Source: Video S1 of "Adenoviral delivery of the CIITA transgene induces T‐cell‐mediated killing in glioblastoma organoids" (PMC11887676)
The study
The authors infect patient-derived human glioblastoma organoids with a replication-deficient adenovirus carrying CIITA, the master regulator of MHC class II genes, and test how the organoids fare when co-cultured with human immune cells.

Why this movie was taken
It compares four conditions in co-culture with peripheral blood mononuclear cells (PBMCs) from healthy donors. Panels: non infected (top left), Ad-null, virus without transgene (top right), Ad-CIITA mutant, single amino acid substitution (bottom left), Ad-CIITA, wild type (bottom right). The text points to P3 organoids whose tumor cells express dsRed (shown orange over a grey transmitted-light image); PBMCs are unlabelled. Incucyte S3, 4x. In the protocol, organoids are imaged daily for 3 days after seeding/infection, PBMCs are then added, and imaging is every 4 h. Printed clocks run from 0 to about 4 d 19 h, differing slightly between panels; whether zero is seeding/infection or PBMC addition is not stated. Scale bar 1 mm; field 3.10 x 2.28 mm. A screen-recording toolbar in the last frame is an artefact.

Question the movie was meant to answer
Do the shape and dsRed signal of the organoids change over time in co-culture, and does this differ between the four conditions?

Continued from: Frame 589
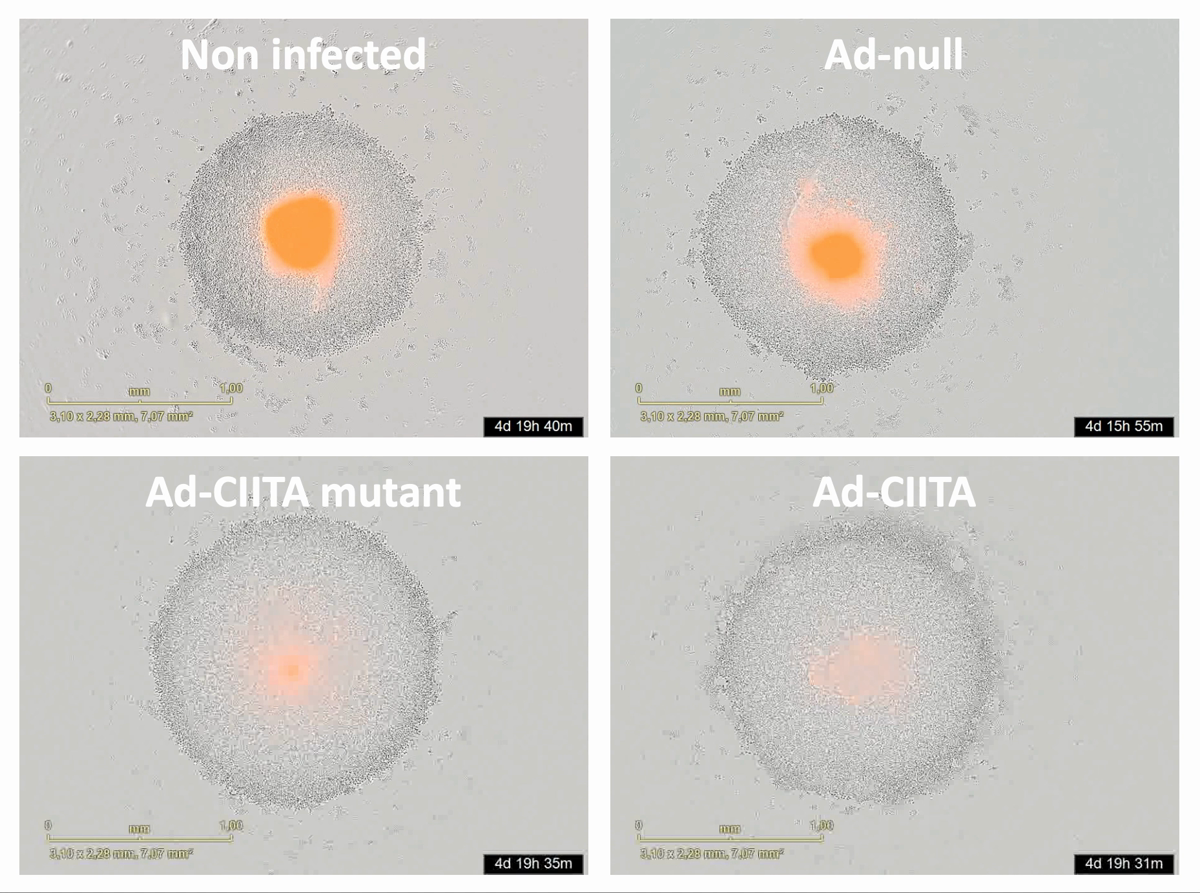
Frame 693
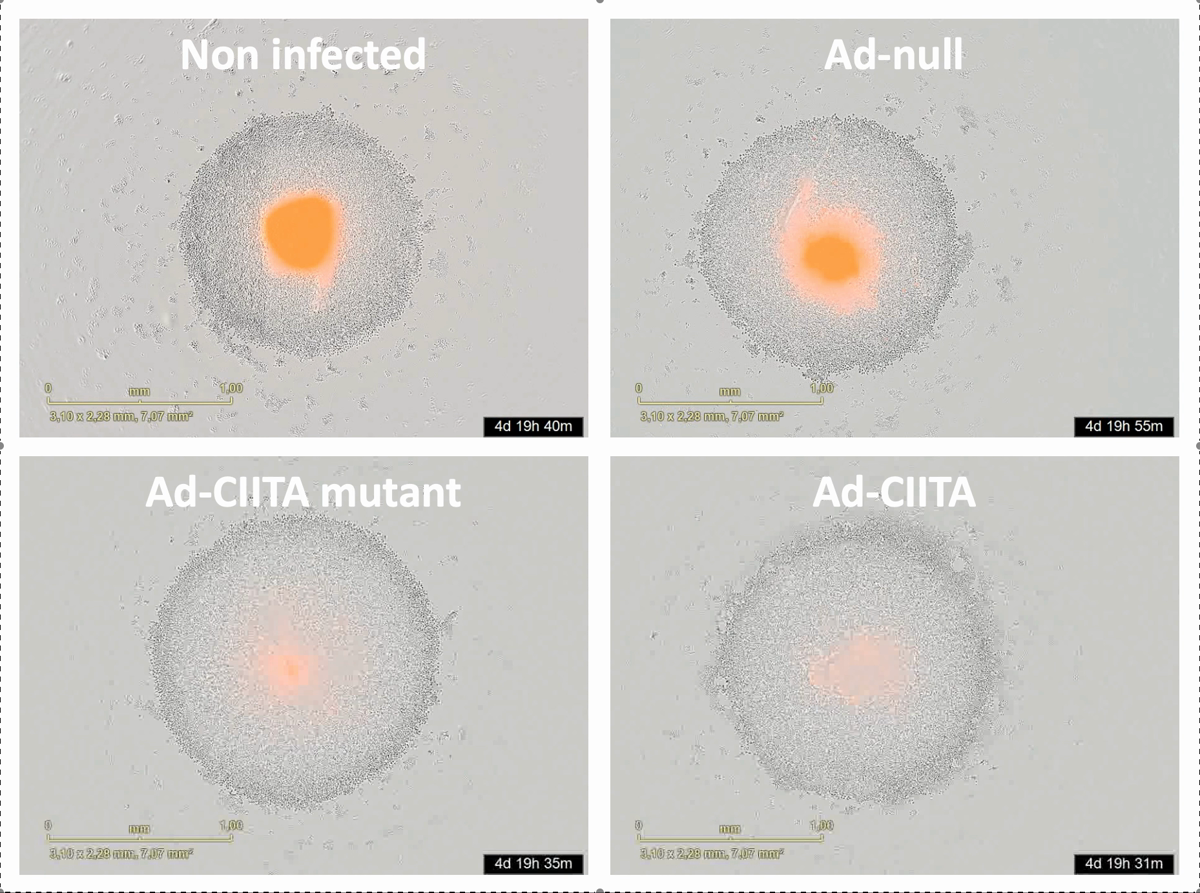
The Ad-null tumor cells have also reached about 60 h of co-culture and still hold together. Their dense dsRed core stays near 0.3 mm, slightly oval, with a softer border and a halo about 0.55 mm wide, and a few dsRed-positive specks lie among the nearby PBMCs. The fibre looks somewhat sharper while the halo persists, so halo width again does not follow the fibre's focus. Slight surface shedding is therefore likely, perhaps from background donor-versus-tumor recognition or a mild effect of the virus, but the core is not collapsing and the overall dsRed is not falling. The other three clocks are unchanged, so the small differences in the mutant's weak signal are compression, not further loss.

All four tumors can now be compared at the same co-culture age: the two without CIITA keep dense cores, while both CIITA tumors have lost theirs. The wild type reached by 24 h the level of central dsRed that the mutant reached only at about 60 h, a day and a half later. That pattern is consistent with CIITA making tumor cells vulnerable to PBMCs, less efficiently when mutated. Class II recognition and T-cell killing remain inferred, and one organoid per condition without a PBMC-free control cannot exclude direct toxicity.

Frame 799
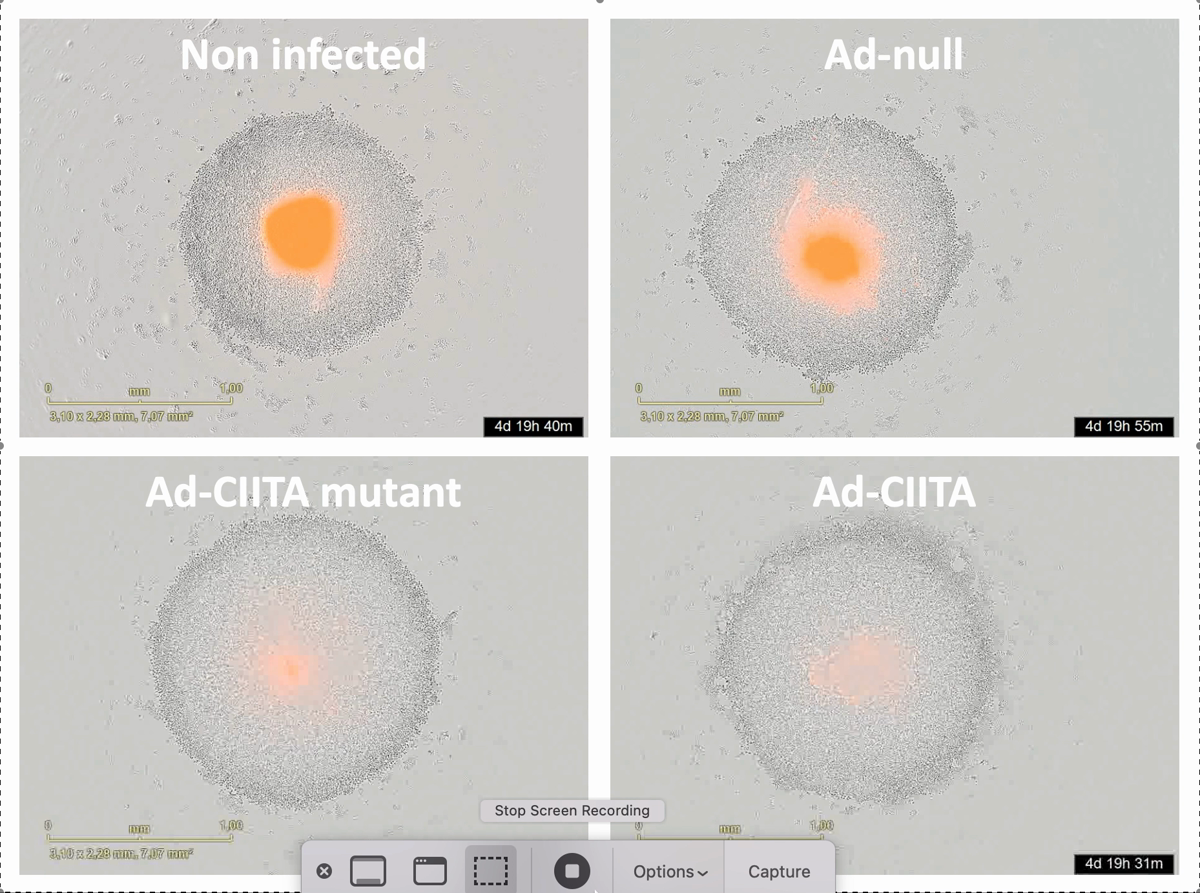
No biological time has passed: the clocks still readable are unchanged, and the tumor cells and PBMC discs are the same in all four wells, so the state at about 60 h of co-culture is where the evidence ends. The non-infected and Ad-null tumor cells still hold dense dsRed cores of roughly 0.4 and 0.3 mm, while both CIITA tumors persist only as weak, diffuse signal, the mutant with a faint central point.

That residue leaves open whether any tumor cells survive, because dsRed can outlast the cells that made it and linger in fragments or in cells that have engulfed them; in mouse tumors, dsRed from tumor cells is found inside macrophages and dendritic cells [PMC9384993]. The mutant's delay of about a day and a half rests on one organoid each, and the mutant one began co-culture about a third larger in area, so the delay cannot be assigned to the substitution alone.

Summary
Glioblastoma cells in each organoid are held together by adhesion, and dsRed reports their mass and packing. Over the first two days, apparently without immune cells, the tumors stayed densely dsRed-positive. The Ad-null organoid rounded up, while the mutant later became rough-edged. PBMCs appeared by about 2 d 8 h and within 4 h gathered into similar discs in all wells, probably by settling on a curved floor.

The tumors then diverged. By about 12 h of co-culture both CIITA cores were narrowing within unchanged outer outlines. Wild type lost its core by 24 h, leaving a weak patch that faded in place and only stretched at the end. The mutant core eroded more slowly, while very faint dsRed spread among its PBMCs; it was a weak spot by 48 h and nearly gone by 56 to 60 h. Non-infected and Ad-null cores persisted to 4 d 19 h, and the non-infected dsRed area rose by about a third over the first 40 h of co-culture.

Known biology suggests that CIITA induces class II and lets CD4 T cells recognise tumor cells. Neither class II nor killing was visible here.

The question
Yes: shape and dsRed change, and differently between conditions. The PBMC-addition frames (2 d 7–8 h) show four dense organoids. Divergence begins in the 2 d 19 h frame, where Ad-null still shows 2 d 15 h, so the matched comparison comes later. At 4 d 7 h and 4 d 19 h, non-infected and Ad-null keep cores near 0.4 and 0.3 mm, Ad-null with a wider halo, while both CIITA organoids are diffuse remnants, wild type losing its core about a day and a half earlier.

The descriptive question is answered clearly for these four organoids, but the cause only partly: each condition has one organoid, starting sizes differ, PBMC cover and focus affect signal, the displayed dsRed is saturated in dense cores, and no PBMC-free wells are shown.

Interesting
The mutant tumor also collapses, only later. The substitution may leave residual activity, or CIITA may act without class II, for example by enhancing class I [PMC3868913]. The loss is clear; what causes the delay is uncertain because this organoid began larger. Test size-matched replicates with and without PBMCs, measuring class I, class II and CIITA levels, plus class II blockade or knockout.

Wild-type loss begins by about 12 h and its dense core is gone by 24 h, fast for priming naive T cells; in a mouse lymphoma model naive CD4 T cells killed little until they became Th1 effectors [PMC3995058]. Memory alloreactive T cells, NK cells or direct toxicity could contribute. Timing is fairly sure, the cause unknown. Test CD4, CD8 or NK depletion, autologous PBMCs, and a caspase reporter.

The PBMC discs widen late in both CIITA wells: the mutant's from about 1.47 mm at 24 h to 1.64 mm at the end, and Ad-CIITA's from about 1.47 mm at 40 h to 1.63 mm, mostly in the last 16 h. Both control discs barely change. Immune proliferation or enlargement, motility or dispersed tumor debris could explain it; focus could too, especially in the Ad-CIITA well, so confidence is moderate for the widening and low for its cause. Test with labelled PBMCs, dye dilution and CD25 or CD69 staining.

